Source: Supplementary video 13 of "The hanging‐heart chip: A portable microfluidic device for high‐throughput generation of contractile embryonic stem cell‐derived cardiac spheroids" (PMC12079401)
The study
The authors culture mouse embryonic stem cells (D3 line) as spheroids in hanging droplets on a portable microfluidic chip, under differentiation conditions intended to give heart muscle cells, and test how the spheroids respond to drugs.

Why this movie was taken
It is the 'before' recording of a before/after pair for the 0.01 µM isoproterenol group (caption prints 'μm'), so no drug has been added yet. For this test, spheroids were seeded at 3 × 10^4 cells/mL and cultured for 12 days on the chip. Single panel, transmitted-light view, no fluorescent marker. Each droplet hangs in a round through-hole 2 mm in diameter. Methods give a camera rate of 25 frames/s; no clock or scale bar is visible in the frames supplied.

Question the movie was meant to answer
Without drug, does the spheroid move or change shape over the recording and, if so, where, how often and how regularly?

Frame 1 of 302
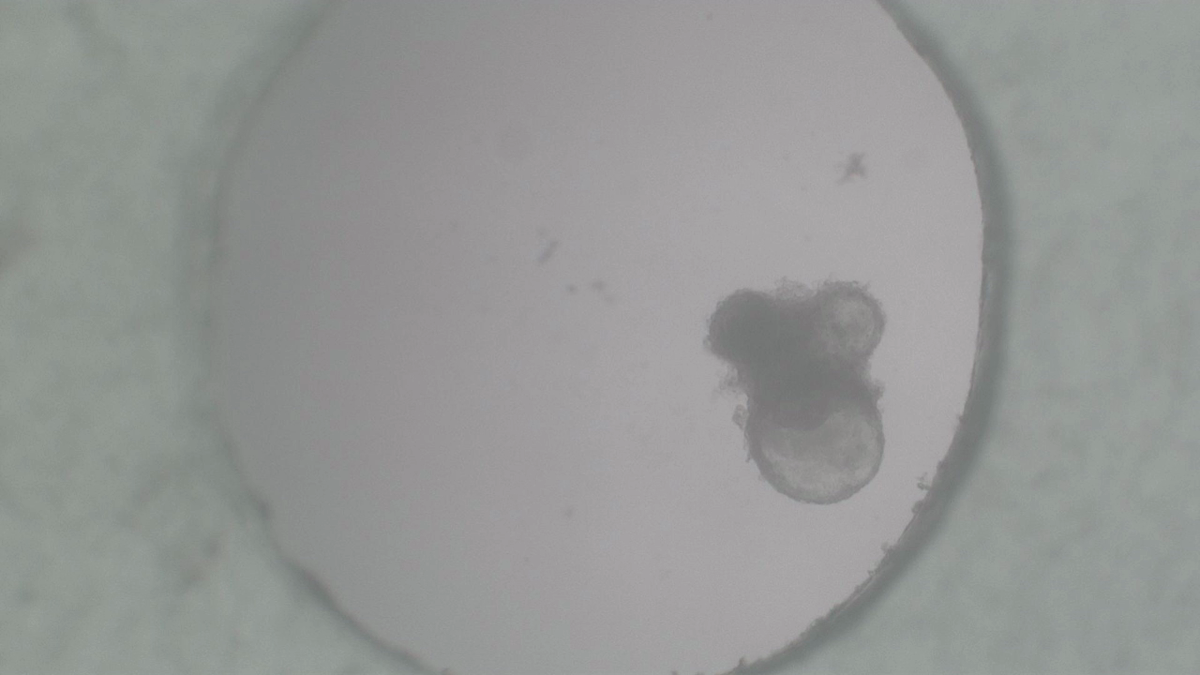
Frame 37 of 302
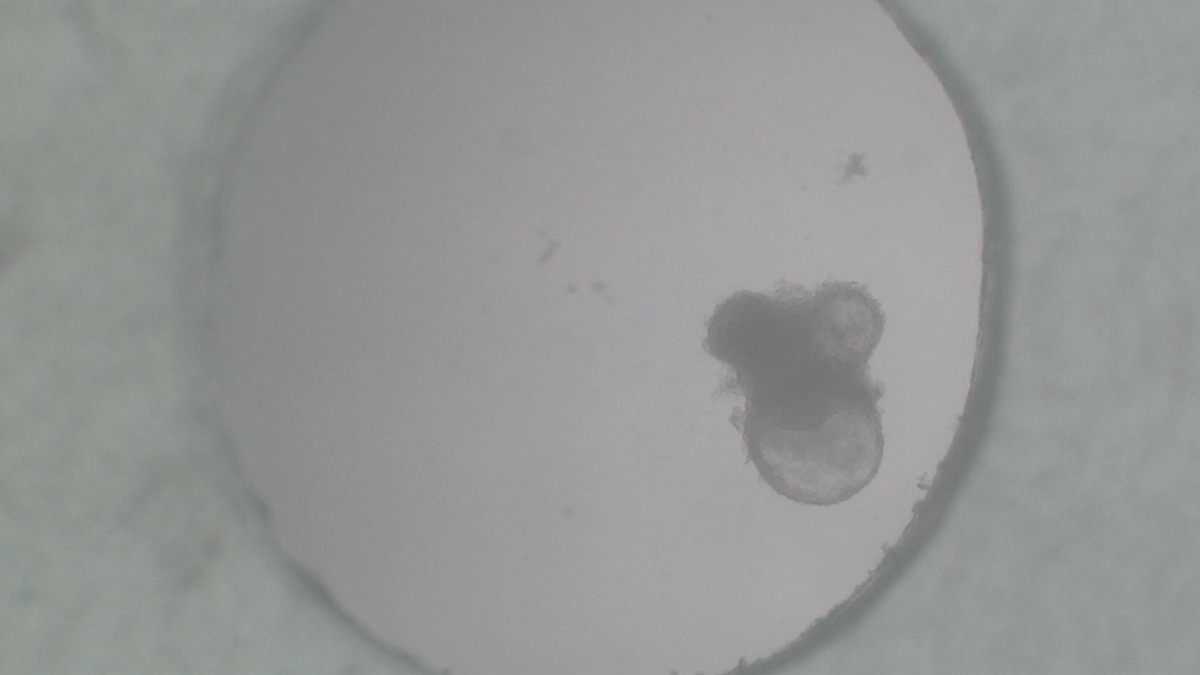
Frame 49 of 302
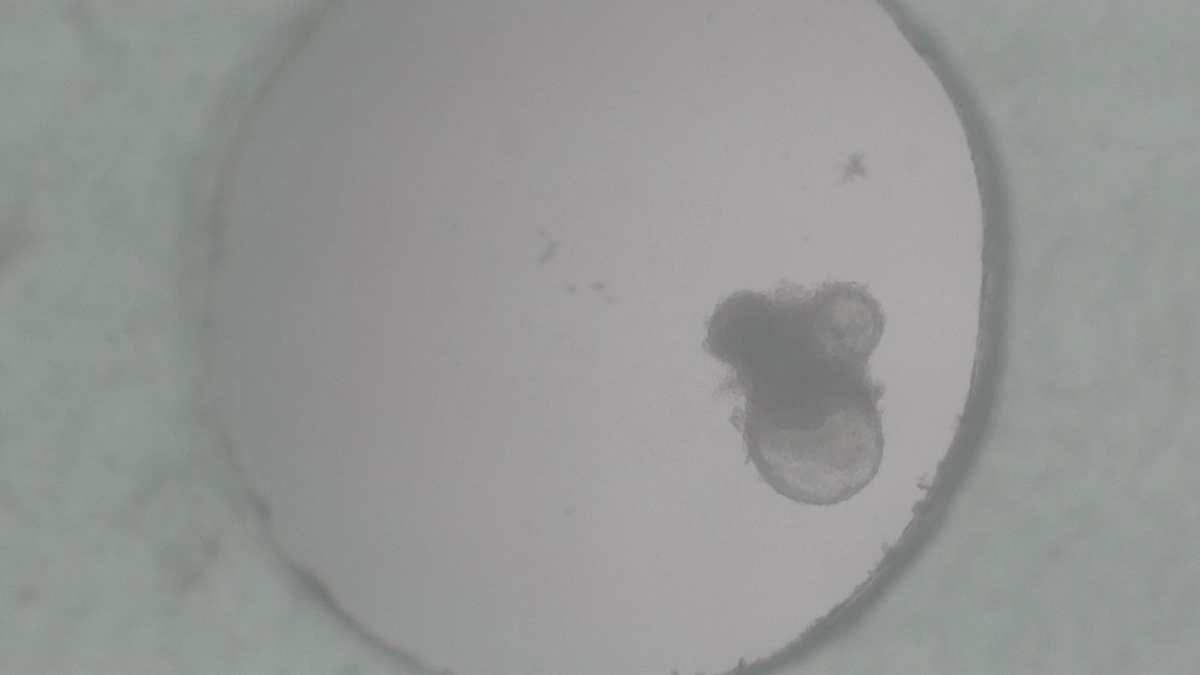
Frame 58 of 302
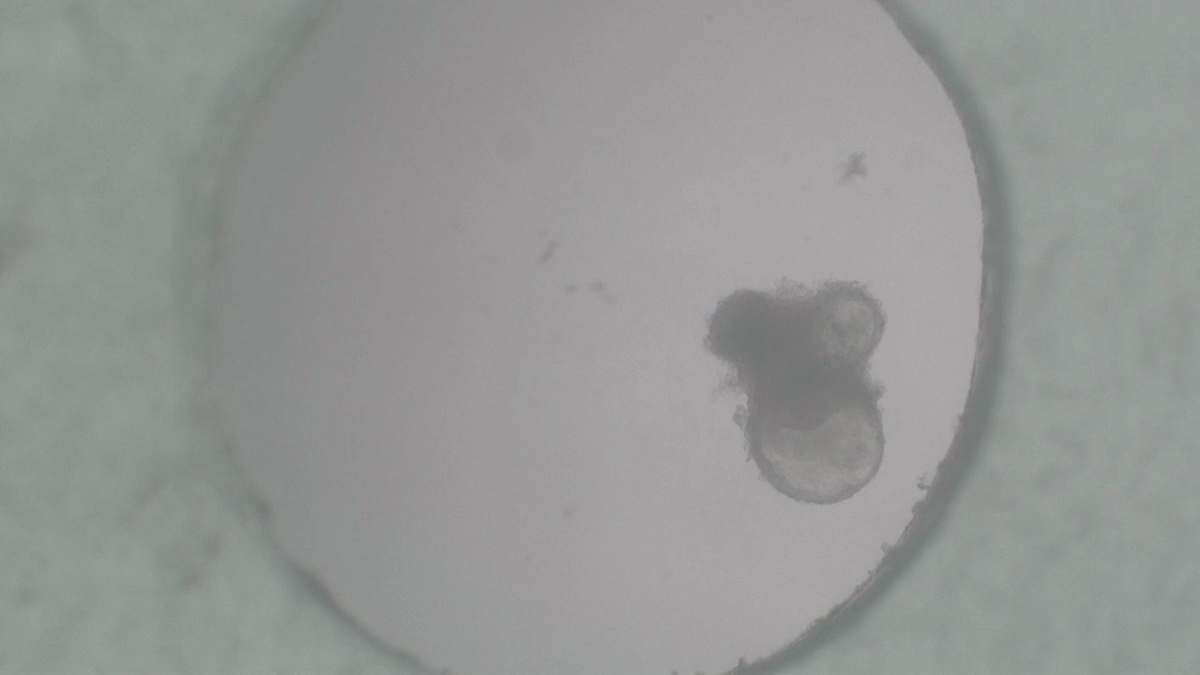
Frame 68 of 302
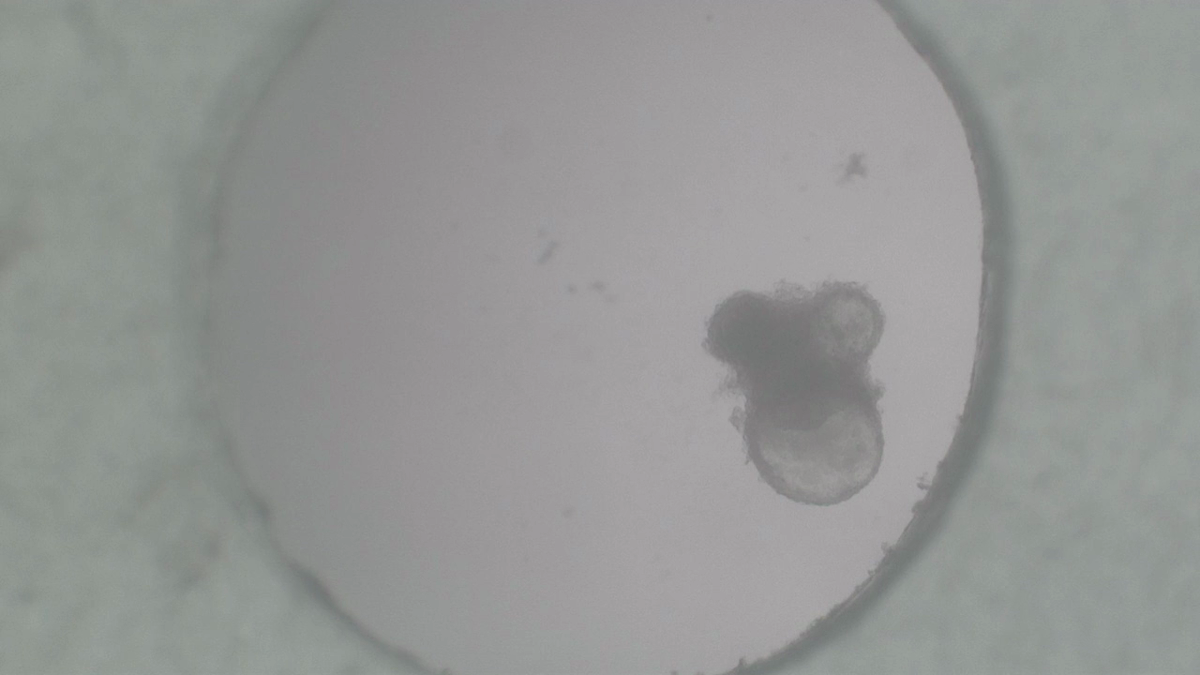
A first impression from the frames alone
The recording captioned as drug-free may not be drug-free: the same body seems to reappear, beating far more slowly, in a movie captioned as treated. Seen here: one distinctive three-lobed body makes 20 upstrokes in about 10 s (about 121 per minute). From my earlier comparison, not from these sheets: video 16, captioned as after 1 µM isoproterenol, appears to show this body beating five times in 10 s, while the movie captioned as this one's 'after' shows a differently shaped body. Established: a β-agonist normally raises the rate, so a body slowing about fourfold under it would be unexpected. Inference: captions may be exchanged and this may be the stimulated state. Cooling, handling, desensitisation or a real negative response remain possible. If the captions were exchanged, the size and even the direction of the dose response would change.

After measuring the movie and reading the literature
Drug movies probably carry shifted before/after captions
The movie captioned as drug-free shows the same heart-cell ball, in the same well, as a movie captioned as drug-treated; the paper's own graphs suggest that four movie captions are shifted, so the fast beating here is probably the drugged state and the drug does not oddly slow the beat.

What could not be tested comes first: there are no file times, well records or washout, so which recording contained drug is inferred, not seen.

What is seen is identity. An embryoid body's outline and the machined hole it hangs in are individual, so a before/after pair should share both. With the body masked out, the rim and chip texture of this movie register to video 16 (captioned 'after 1 µM') in 48 of 56 patches, but to its captioned partner, video 14, in 10. Video 14 instead matches video 15 (41/56). The no-drug pair 11/12 scores 56/56; the 12 wrong pairings score 7-12. The bodies agree: 0.90 for 13-16 and 0.88 for 14-15 after a turn of about 128 degrees, against at most 0.75 for wrong pairs. Two of two captioned drug pairs are therefore mispaired.

With repeated conversion frames removed, this movie has 20 beats in 10 s (121/min) and video 16 has five irregular beats (33/min); 14 and 15 run at 97 and 127/min. Read by caption, isoproterenol would slow this body almost fourfold, against the established action of a β-agonist.

Figure 5a offers an ordinary answer. Its '1 µM_before' trace is slow and irregular (33.0/min) and '1 µM_after' fast (121.5/min), like video 16 and this movie; '0.01 µM_after' (129.9/min) is near video 15. Of 24 possible assignments of four movies to four panels, the one-place caption shift fits best by rate, and the printed captions rank 21st. Three consecutive irregular intervals in the '1 µM_before' panel match video 16 to 0.03 s, with a chance of about 1% under a simple model.

Several measurements do not help or go against it. '0.01 µM_before' is plotted at 110/min, while video 14 gives 97, and this movie's 121 is no further away. The 0 µM panels run at about 67/min, against 76 in videos 11/12. Only three of six panels match a movie within about 2%, so some plotted clips are not the published ones. Video 16's local swing (1.2%) is smaller than the plotted peaks. Relaxation times were too coarse to show a β-agonist signature.

Methods cite 'Movie 16' for medium exchange, which the list makes video 10, so movies were renumbered at some point; that this caused the shift is inference.

The first reader was right that the body recurs and that this is probably the stimulated state, at 1 rather than 0.01 µM. The dose-response printed in Figure 5 need not change: the captions, not the graph, appear wrong. Anyone reusing these four movies by caption would be misled. This is a data note about four files from one paper, with no new biology.

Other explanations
1) Same mapping but 14 and 15 the other way round: about 4%; second-best pair-consistent fit, and would make 0.01 µM slow the beat. It leaves this movie's status unchanged.
2) One well dosed serially, slowing later by desensitisation, cooling or handling: about 4%; does not explain why 14 and 15 also share a well, nor the Figure 5a '1 µM_before' match.
3) A true negative response in this body (V16 really treated): about 2%; contradicted by Figure 5a.
4) Figure 5a mislabelled and movie captions right: about 1%; still leaves the wells mispaired.
5) Other mappings: about 1%; log error 2.4 or more.
6) Two look-alike bodies or wells: below 1%; 48/56 background patches against 7-12 for 12 wrong pairings.
7) Rate artefact from repeated frames: excluded; repeats removed before counting.

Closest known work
PMC12079401 (opened; source): Figure 5a shows traces matching this movie as '1 µM_after' and V16 as '1 µM_before'. Same biology; what is left as new is only that the movie captions disagree with it. It is the only paper opened. PMC4690607 and PMC5603700 (seen as search abstracts only, a check, not opened): isoproterenol as a chronotropic drug, and β-adrenoceptor activation as positively chronotropic, in human iPSC heart cells; different cells, no bearing on these files. My two searches for a correction found none in PMC, which does not rule one out elsewhere.

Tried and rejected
Unfiltered body matching was too unspecific; replaced by high-pass matching and background patch consensus. SIFT and OpenCV were unavailable. Contraction/relaxation times do not discriminate. An exact clip match for all panels failed: 0 µM (both) and 0.01_before differ by about 12-14%. First whole-region components were dominated by lamp flicker and the black last frame, and were not used for counting.

